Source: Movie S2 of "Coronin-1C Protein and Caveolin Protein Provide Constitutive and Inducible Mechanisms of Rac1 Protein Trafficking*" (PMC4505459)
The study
The authors ask how coronin-1C (Coro1C) and caveolin (Cav) affect the trafficking of Rac1, a regulator of membrane protrusion, in fibroblasts exposed to fibronectin fragments.

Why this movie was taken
To map Rac1 activity in live mouse embryonic fibroblasts carrying the Raichu-Rac FRET probe. Three panels, left to right: control (Ctrl), caveolin knockdown (Cav KD), Coro1C knockdown (Coro1C KD). Cells are spread on 50K, a fibronectin fragment that binds integrin; a soluble syndecan-4-binding fragment, H/0, is then added (white flash). False colour shows the YFP/CFP FRET ratio, which reports Rac1 activity; no colour key is visible in the frames seen. One frame every 2 min; printed numbers are minutes relative to H/0, from -11. Final clocks differ between panels (43, 47, 41). Scale bar probably 10 µm, as in the matching figure.

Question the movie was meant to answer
Where in each cell is Rac1 active before and after H/0, and does this differ between the three conditions?

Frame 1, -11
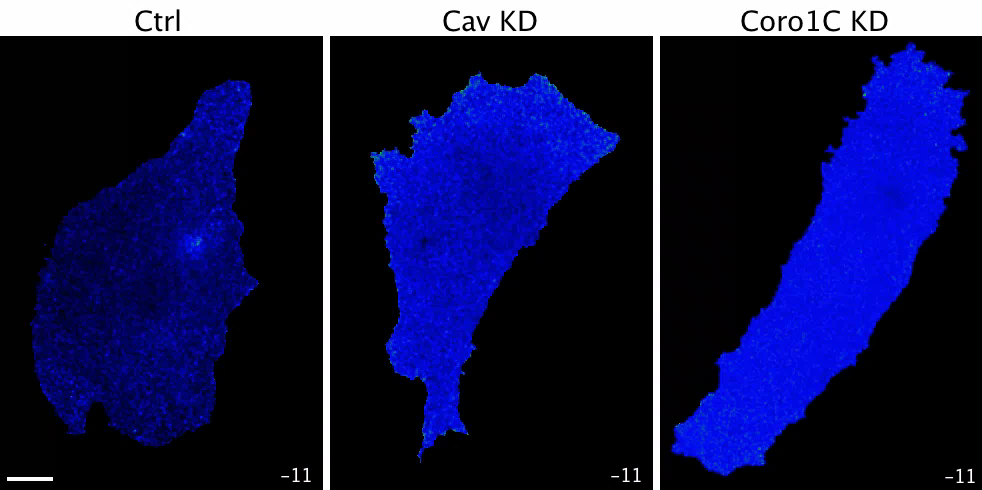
Rac1 is a membrane-associated GTPase that switches on when exchange factors load it with GTP, and it then drives the branched actin assembly that pushes out lamellipodia. Raichu-Rac carries Rac1 and a Rac-binding domain from its effector PAK between CFP and YFP, so GTP loading folds the probe and raises FRET. On 50K these fibroblasts can adhere through integrin, but GTP loading of Rac1 on matrix is known to depend on syndecan-4 (PMC3202633), which activates PKCα. H/0 will supply that missing signal. The knockdowns then test whether caveolin, which supports endocytosis, and Coro1C, an actin-binding protein, control where Rac1 becomes active.

Eleven minutes before H/0, the control cell is well spread yet apparently quiet: its ratio is low over its broad body and most of its margin. It is not even, though. The narrow arm already reads about one and a half times the body, and an interior patch at the arm's base is higher still. That pattern could be probe on perinuclear membranes, existing polarity, or a ratio error linked to cell thickness. The Cav KD cell has a higher ratio, strongest along its broad, ragged end and corners, suggesting Rac1 is already active at that edge. The elongated Coro1C KD cell is raised almost uniformly, with only faint edge enrichment and small projections at both ends and along its sides. With one cell per condition and no colour key, these baseline differences remain provisional.

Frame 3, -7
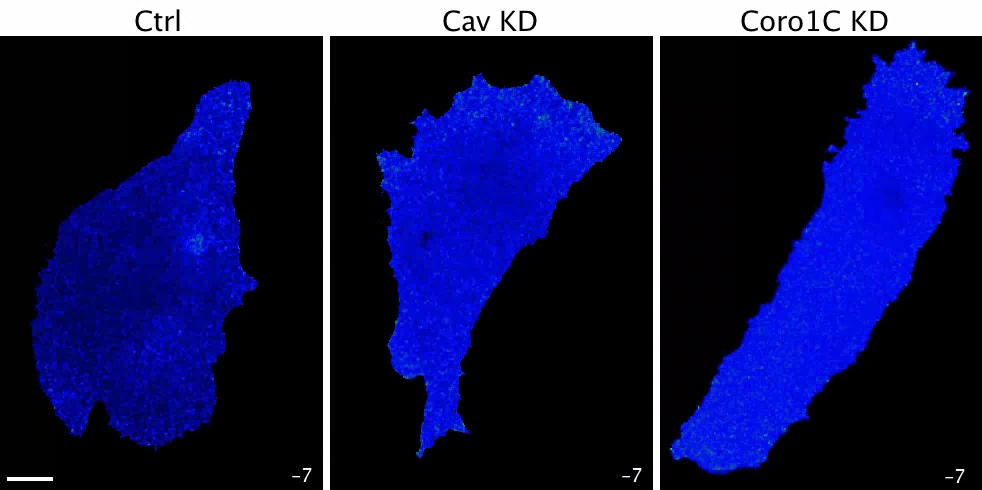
All three cells are still at a pre-stimulus steady state, with no sustained, localised burst of Rac1 activation and almost no net advance or retraction of their margins over four minutes. This fits integrin adhesion to 50K holding the cells spread while the syndecan-4 signal is missing, with Rac1 loading and GTP hydrolysis probably in balance.

The control cell's displayed ratio holds level to -9 and then climbs by about 40% across the whole cell at -7, without protrusion. Arm and body rise in the same proportion, so the arm stays about one and a half times the body. A cell-wide shift like this is more likely drift in the ratio than Rac1 switching on, so it sets the variation that any H/0 response must exceed. The interior patch stays in place, which argues against random pixel noise but not against a thickness effect.

The Cav KD cell's broad end dims and recovers, with brighter spots near one corner, so its edge bias persists but fluctuates. The Coro1C KD cell remains diffusely raised, with slightly more speckle at its ends and no dominant front.

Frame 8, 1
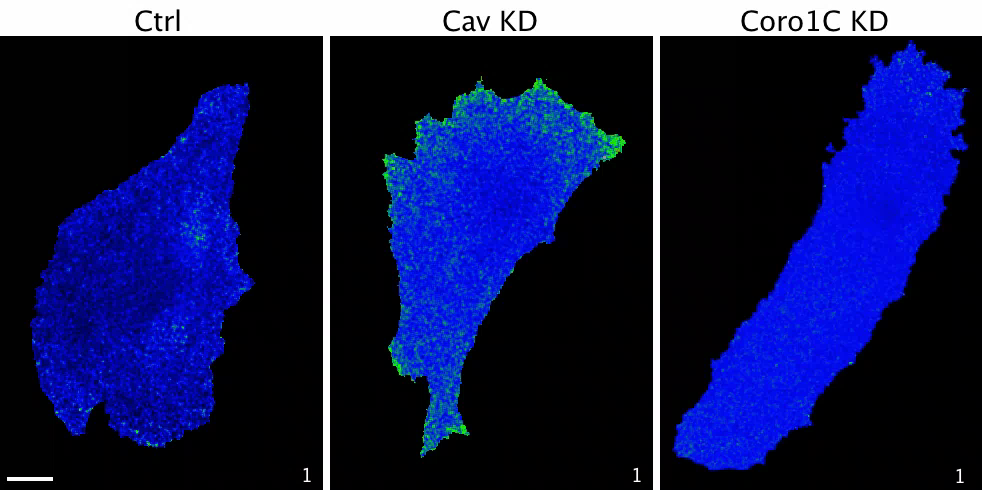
One minute after H/0, the Cav KD cell gives the first clear response, with the probe reporting higher Rac1 activity over most of the cell and most strongly along the broad end, at its corners and at the tail tips. The ratio had risen modestly at -3 and fallen back by -1, but this jump is larger, and the edge gains more than the interior. Speed is no obstacle: soluble H/0 thins integrin clusters in fibroblasts within a minute (PMC3202633), so syndecan-4 signalling could plausibly load Rac1 this fast. Caveolin loss also blocks H/0-triggered integrin uptake (PMC3202633), so integrin left at the surface or Rac1 freed from caveolin-dependent sequestration might favour activation at the edges, but this is a guess. The margin has not advanced, so any activation precedes protrusion. With one frame after addition, a focus or ratio shift could explain the cell-wide part of the rise.

The control cell lifts by about a fifth over its broad body and far margin while the narrow arm does not rise, and its interior patch looks more diffuse. It gains scattered speckle but no coherent active edge. The Coro1C KD cell stays uniform, showing no detectable early response.

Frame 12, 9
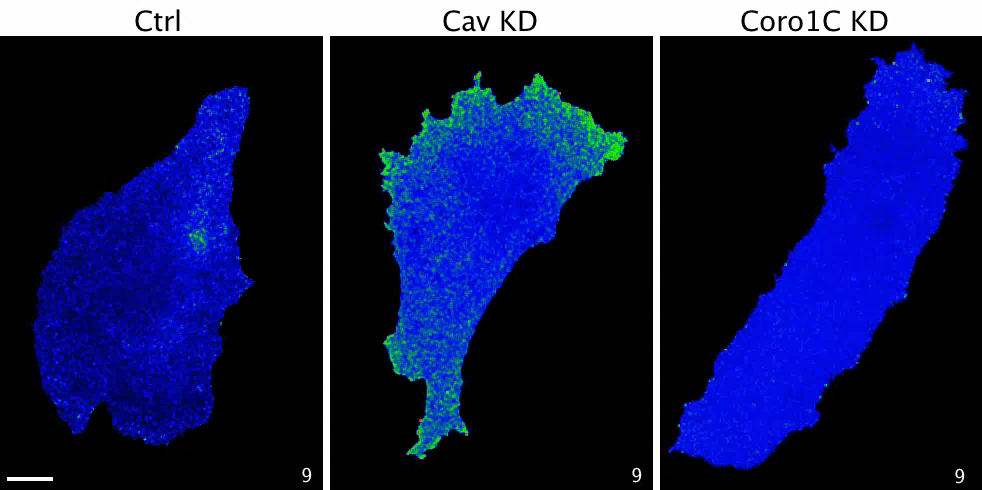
The Cav KD cell now sustains Rac1 activation at its margin, so the early rise was not simply a one-frame artefact. The signal peaks at 5, when the displayed ratio is about 60% above its level just before H/0, with a wide active band along the broad end, and it eases by 9. The interior rises and falls in step with the edge, which could be drift or activation throughout the cell. The edge-specific part is clearer: the margin now exceeds the interior by about 22%, twice the excess just before H/0. Continued GTP loading at the margin could maintain that bias. A fine process about 2 µm long stands out from the broad end at 7, and the corners and tail tip lengthen only slightly, so active Rac1 is not yet producing a broad lamellipodium.

In the control, the interior patch condenses again and signal fills the adjoining narrow arm, peaking at 5 and mostly fading by 9. The broad body rises by the same 30% at 5, so this looks like a cell-wide lift that is most conspicuous where the arm already stood higher. The Coro1C KD cell remains uniform and its ratio drifts down by about 5%, edge and interior alike, which is the opposite of activation and may be bleaching or drift.

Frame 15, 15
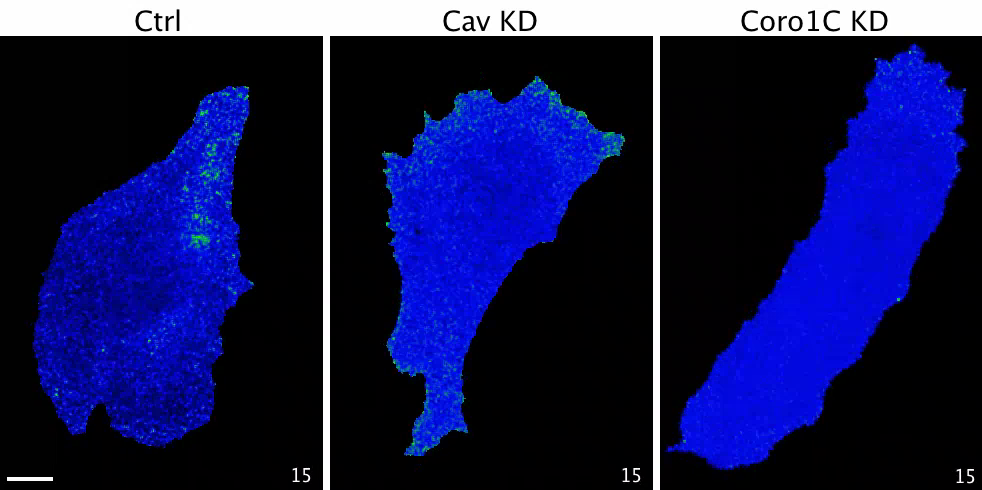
The Cav KD cell lifts once more at 11, short of its level at 5, then falls quickly at 13 and again at 15. At 11 the probe is high around most of the margin and into the tail; by 15 only weak signal is left at the corners and edges. GTP hydrolysis driven by GAPs may have overtaken exchange-factor loading, or Rac1 may have left the membrane. Edge and interior both drop by about a fifth, however, so ratio drift could account for much of the fall. Even at 15 the margin stays about 18% above the interior, more than just before H/0, so the edge bias has not been lost. The margin never advances broadly. The fine process on the broad end is last seen at 13, although it is thin enough that it may simply have dropped below detection.

In the control, signal along the narrow arm appears as clusters that reach its tip by 15. Since just before H/0 the arm and the broad body have both risen by about 20%, so the arm keeps its earlier lead rather than gaining on the rest of the cell. The arm has not extended.

The Coro1C KD cell stays uniform and drifts slightly lower. A thin projection at one end comes and goes, with no accompanying Rac1 focus.

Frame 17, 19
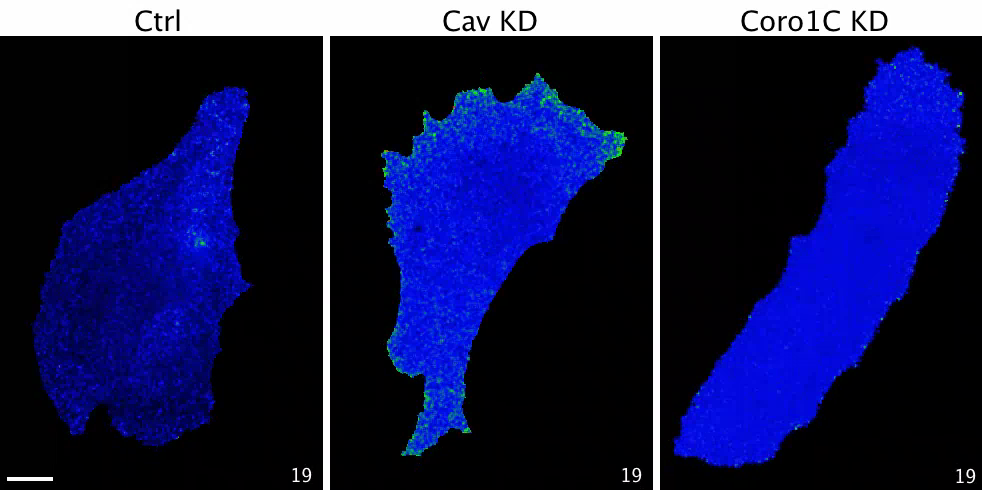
The Cav KD cell brightens again within two minutes, so the fall at 15 was a lull. At 17 the probe rises at the broad end, the corners and the tail, along with much of the interior; by 19 the interior has eased while the margin keeps more of its gain. The margin's excess over the interior creeps up to about 21%. Its return to the same edges suggests that exchange factors or a local supply of Rac1 persist there. The interior moves almost as much as the edge, so the rise and fall themselves could still be ratio drift laid over a steadier edge bias. The edge barely advances, so Rac1 activity alone is not driving a broad lamellipodium.

In the control, the signal along the arm falls by 17 and shrinks to the original interior patch by 19. The broad body falls at least as steeply, by nearly 30% against about 24% in the arm. This is therefore a cell-wide drop, and it does not show Rac1 switching off in the arm alone.

The Coro1C KD cell no longer shows its thin end projection and remains uniform; the isolated bright points on its margin do not form an active zone.

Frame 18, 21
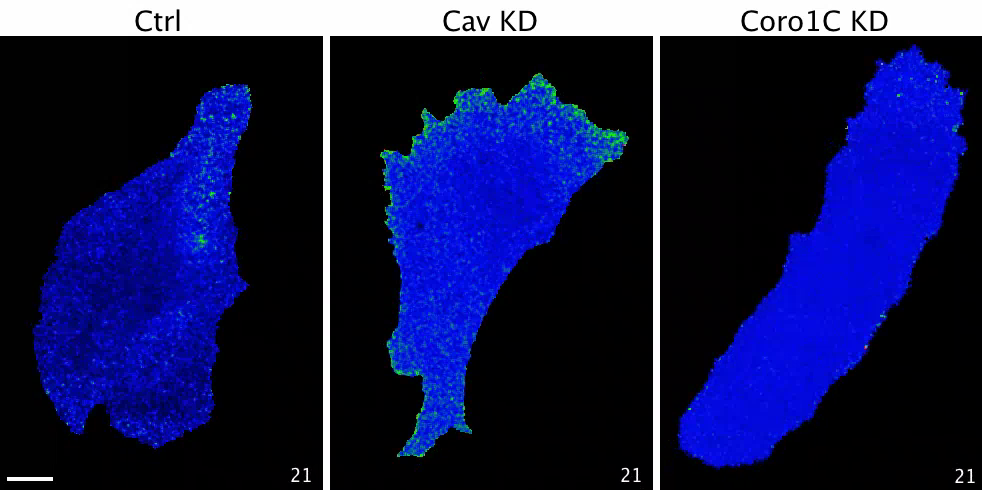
The control cell brightens again within two minutes, and clusters now run along the narrow arm from the interior patch toward the tip, which has barely moved. This is the territory that lit up by 15. The broad body rises by just over a third and the arm by about a quarter, so the arm remains the highest region without gaining on the rest. Whenever the body has matched its pre-H/0 level, the arm has matched its own as well. Up to now, then, the frames show a standing arm bias carried up and down by the whole cell, and not a separate H/0 response in the arm. A fixed pool of Rac1 or exchange factor in the arm could produce that, as could a thickness-related ratio error.

The Cav KD cell keeps Rac1 active around the broad end, the corners, one flank and the tail, a little more strongly than at 19. Activity there remains spread over several edges, without broad protrusion.

The Coro1C KD cell stays uniform and still lacks a dominant active region. Its ends shift only slightly, and its few bright points remain isolated.

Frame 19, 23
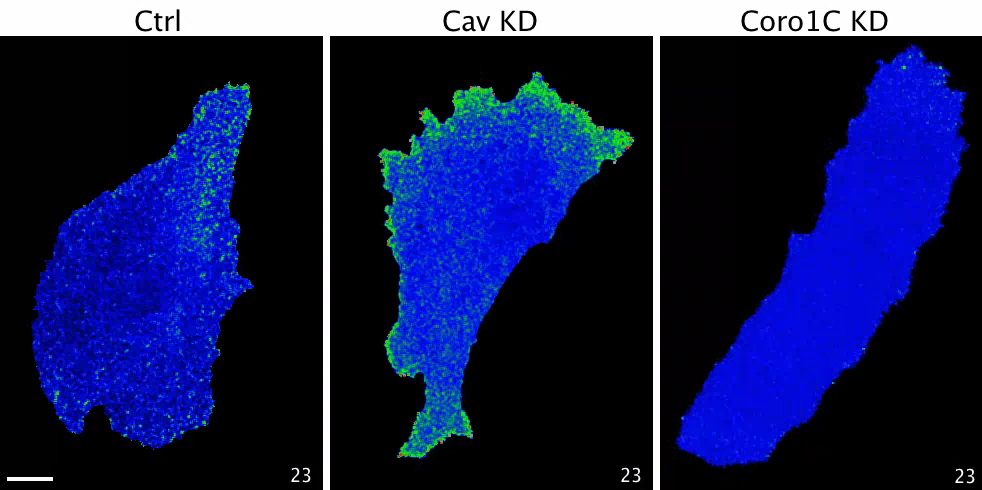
The control cell now rises beyond anything it showed before, in the arm and in the rest of the cell together, each by about a fifth since 21. The arm carries dense clusters from base to tip and remains the clear maximum, while speckle also rises over the body and the opposite margin. A late, cell-wide gain in Rac1-GTP that keeps the existing arm bias would explain this, and so would ratio drift. The condensed interior focus seen at 21 has dispersed into the broader zone, which could mean Rac1 moving outward from an internal pool or new GTP loading along the arm; a ratio map cannot separate the two. The tip shifts by less than 1 µm.

The Cav KD cell intensifies at the broad end, the corners, one flank and the tail, forming a thicker band around a lower interior. Edge and interior rise by similar fractions, so part of this may be cell-wide. The margin's excess over the interior reaches about 25%, the highest so far, which supports persistent loading of Rac1 at several margins at once. One corner reaches about 1.5 µm farther, but the outline also swells slightly all round, which suggests a focus change.

The Coro1C KD cell remains uniform, and many of its isolated bright points have disappeared or shifted, so they were probably noise.

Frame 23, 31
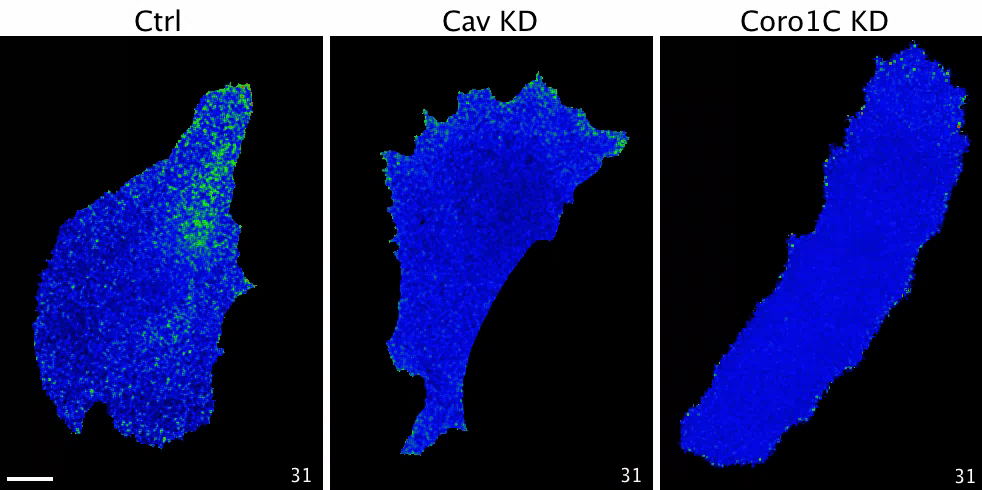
The control cell now stays raised, and its narrow arm is filled with active clusters at every time point from 21. The rise continues to 29 and eases a little by 31. The broad body gains at least as much in proportion as the arm, so the cell holds a higher overall ratio with its earlier polarity preserved; it does not concentrate activity further. Slow, syndecan-4-dependent loading is plausible, because control fibroblasts in earlier work reached peak Rac1 activity about 30 min after H/0 (PMC4179493). The patch at the arm's base re-forms by 25-27 while the arm stays active, which weakens the idea that an internal pool simply emptied outward. The tip still barely moves.

The Cav KD cell loses most of its marginal activity by 27, partly regains it at 29, then drops again by 31, keeping only weak traces at the corners and edges. The interior falls with it. At 31 the margin nevertheless remains about 20% above the interior, more than at a similar interior level before H/0, so an edge bias survives beneath the swings. No broad protrusion followed the strong phase, and the corner's small extension at 23 has largely reversed.

The Coro1C KD cell gains slight speckle at one end and scattered points along its margin. These are too sparse to call an active zone and may be edge noise in the ratio.

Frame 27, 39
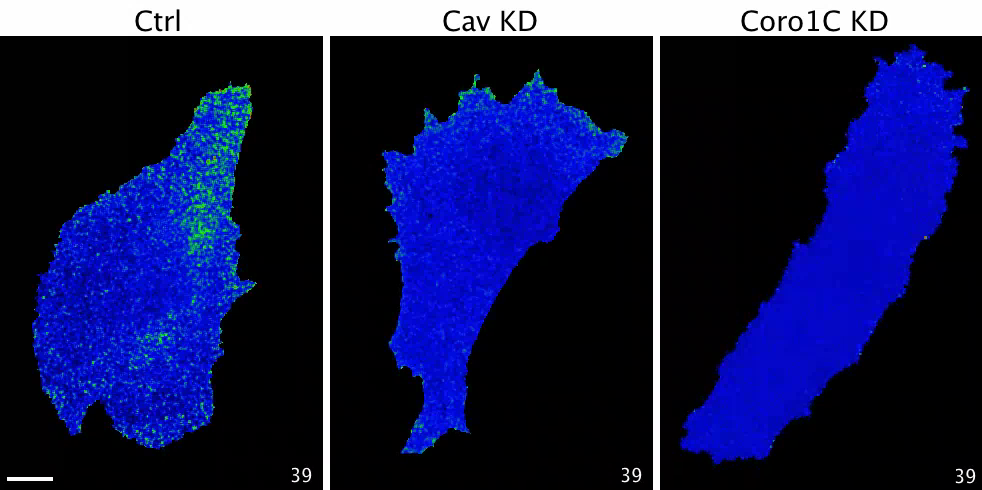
The control cell reaches its highest overall ratio at about 33 and then holds near it, with clusters filling the narrow arm from base to tip at every time point. Relative to the minutes just before H/0, the broad body is up by roughly 70-80% at its height and the arm by about two thirds. Signal in the rest of the cell therefore rises and falls with the arm, and the arm's dominance is the earlier bias persisting at a higher level. The weaker patch toward the opposite end, faintly visible since before H/0, condenses again by 39. The arm's tip holds its position without clear advance.

The Cav KD cell brightens again in one brief step: its ratio stays modest to 35, surges along the broad end, corners, one flank and tail at 37, and largely subsides by 39. The interior moves with the edges, so one frame cannot separate a Rac1 pulse from a cell-wide ratio shift. A fine spike is visible on the broad end at 33-39, at the place where a similar one showed at 7-13 and 25-27, so it is probably a persistent process near the detection limit and not new growth.

The Coro1C KD cell drops by about 15% at 37, edge and interior alike, and recovers only partly by 39, while most marginal points vanish. Its outline also draws in, by about 7% of its area since 35, leaving more notches at its upper end and no Rac1 focus. Loss of spreading, falling probe signal or a focus change could each contribute.

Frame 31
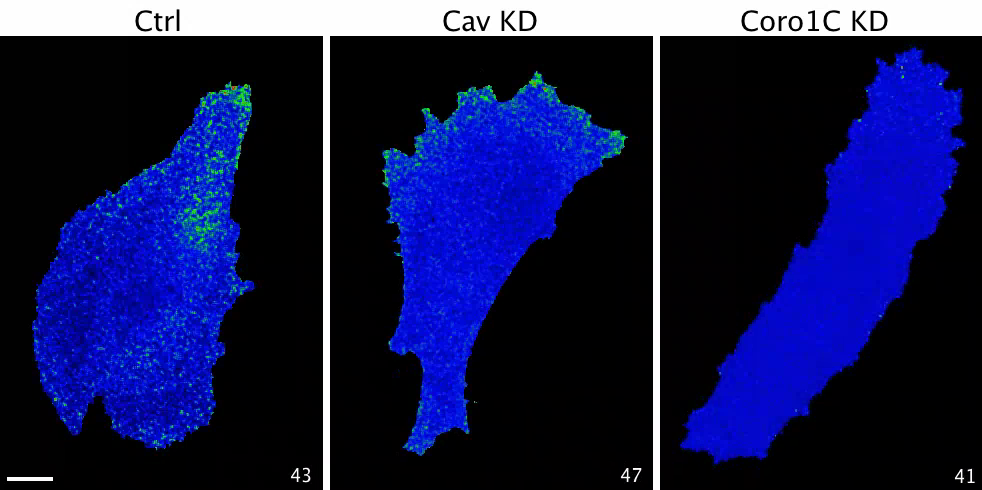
The control cell keeps its narrow arm the most active region until its recording ends at 43, 22 minutes after the signal began its final climb. The ratio falls after 41 in arm and body together, and the weaker patch at the opposite end disperses. The cell thus retains the dominant zone it had before H/0, at a higher level and without clear advance.

The Cav KD cell, followed to 47, brightens again along the broad end, corners and upper flank by 43, then keeps a weaker, patchy band there as the tail falls quiet. The lobe on the flank above the tail draws back from 39 to 43, losing about a fifth of its area, so the one clear edge movement here is a retraction. The fine spike is still seen at 45. Brief dark patches at 41 and 43 are probably imaging artefacts, so the local loss at 41 is not evidence of Rac1 inactivation.

The Coro1C KD cell is still uniform when it ends at 41, about 10% smaller in outline than at 35. Its ratio is also lower than just before H/0, so it shows no activation, as reported for Coro1C-depleted fibroblasts (PMC4179493). Together, these single cells suggest that caveolin helps restrict where Rac1 is active. Coro1C probably frees inactive Rac1 from non-protrusive membrane so it can be supplied to an active zone (PMC4179493). The ratio alone cannot show trafficking.

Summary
Rac1 switches on when exchange factors load GTP and off when GAPs promote hydrolysis. On 50K, integrin holds these fibroblasts spread, and H/0 supplies the syndecan-4 signal thought to drive Rac1 loading. Before H/0 the control cell was low, but its narrow arm and the patch at its base already stood about one and a half times above the body's level; the Cav KD cell had a slight bias toward its broad end, and the Coro1C KD cell was diffusely raised. After H/0 the control ratio fluctuated to 21, then climbed to about 33 and stayed raised to 43. Arm and body moved together, so the arm kept its lead without increasing it in proportion. The Cav KD cell responded by 1 and peaked at 5, with activity at the broad end, corners and tail, later rises around 11, 23 and 37, and a patchy edge band to 47. Its margin stood about 20% above its interior through most of this time, against about 11% just before H/0. The Coro1C KD cell stayed nearly uniform, drifted down, and shrank in outline by about 10% after 35. No cell advanced broadly. Coro1C probably releases and supplies Rac1 to an active zone, as earlier work found (PMC4179493). Caveolin probably limits activation to fewer edges, but how is not shown, because trafficking was not imaged here.

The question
Partly answered. The control cell's activity is highest in one arm, clearest from 23 to 43 (see 31 and 43), but that arm was already highest before H/0 and the body rose by at least as large a fraction. What changes is the cell's overall level, not clearly its polarity. The Cav KD cell activates several margins, including opposite ends, most clearly at 5, 11, 23 and 37. Its edge bias is stronger than before H/0 even when interior levels match, which uniform drift does not explain, although most of each rise and fall is cell-wide. The Coro1C KD cell shows no sustained active zone and no rise (compare -11, 31 and 41). The late control rise fits a published control peak near 30 min, and the flat Coro1C KD cell fits the same work (PMC4179493). Size of response is less certain: the cells start from different ratios, there is no colour key, the control's ratio moved by about 40% before H/0, and each condition has one cell. No cell lacking H/0 is shown, so its causal role is not isolated.

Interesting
1. The Cav KD cell's broad end, tail and interior rise and fall almost in unison, with high points near 5, 11, 23 and 37, while the excess at its margin is steadier. Two layers may be mixed: a persistent edge pool of active Rac1, and cell-wide swings that are either real or instrumental. Moderate confidence in the separation; there is no reliable rhythm in so few samples. Test with faster imaging, a GTP-binding-deficient probe and edge-to-centre ratios in many cells.

2. The control cell's active arm adjoins the patch present at -11 and has nearly the same lead over the body before and after H/0. A perinuclear Rac1 pool or existing polarity might preset the site, with H/0 raising the level. High confidence in the position, low in the cause, because a thickness-related ratio error would also give a fixed pattern. Test with organelle markers, photoactivatable Rac1 and a volume control.

3. In another movie of this study, photoactivated Rac1 left the lateral edge at least as fast in a Cav KD cell as in the control (half gone in about 2 s in both) and more slowly in a Coro1C KD cell (about 3.5 s). That argues against multiple active edges in Cav KD arising simply because Rac1 is not cleared. Freeing Rac1 from caveolin-dependent sequestration, for activation at any edge, fits better. Low to moderate confidence, with one cell each and a different matrix and timescale. Test by photoactivating Rac1 in cells that also report its activity, before and after H/0.

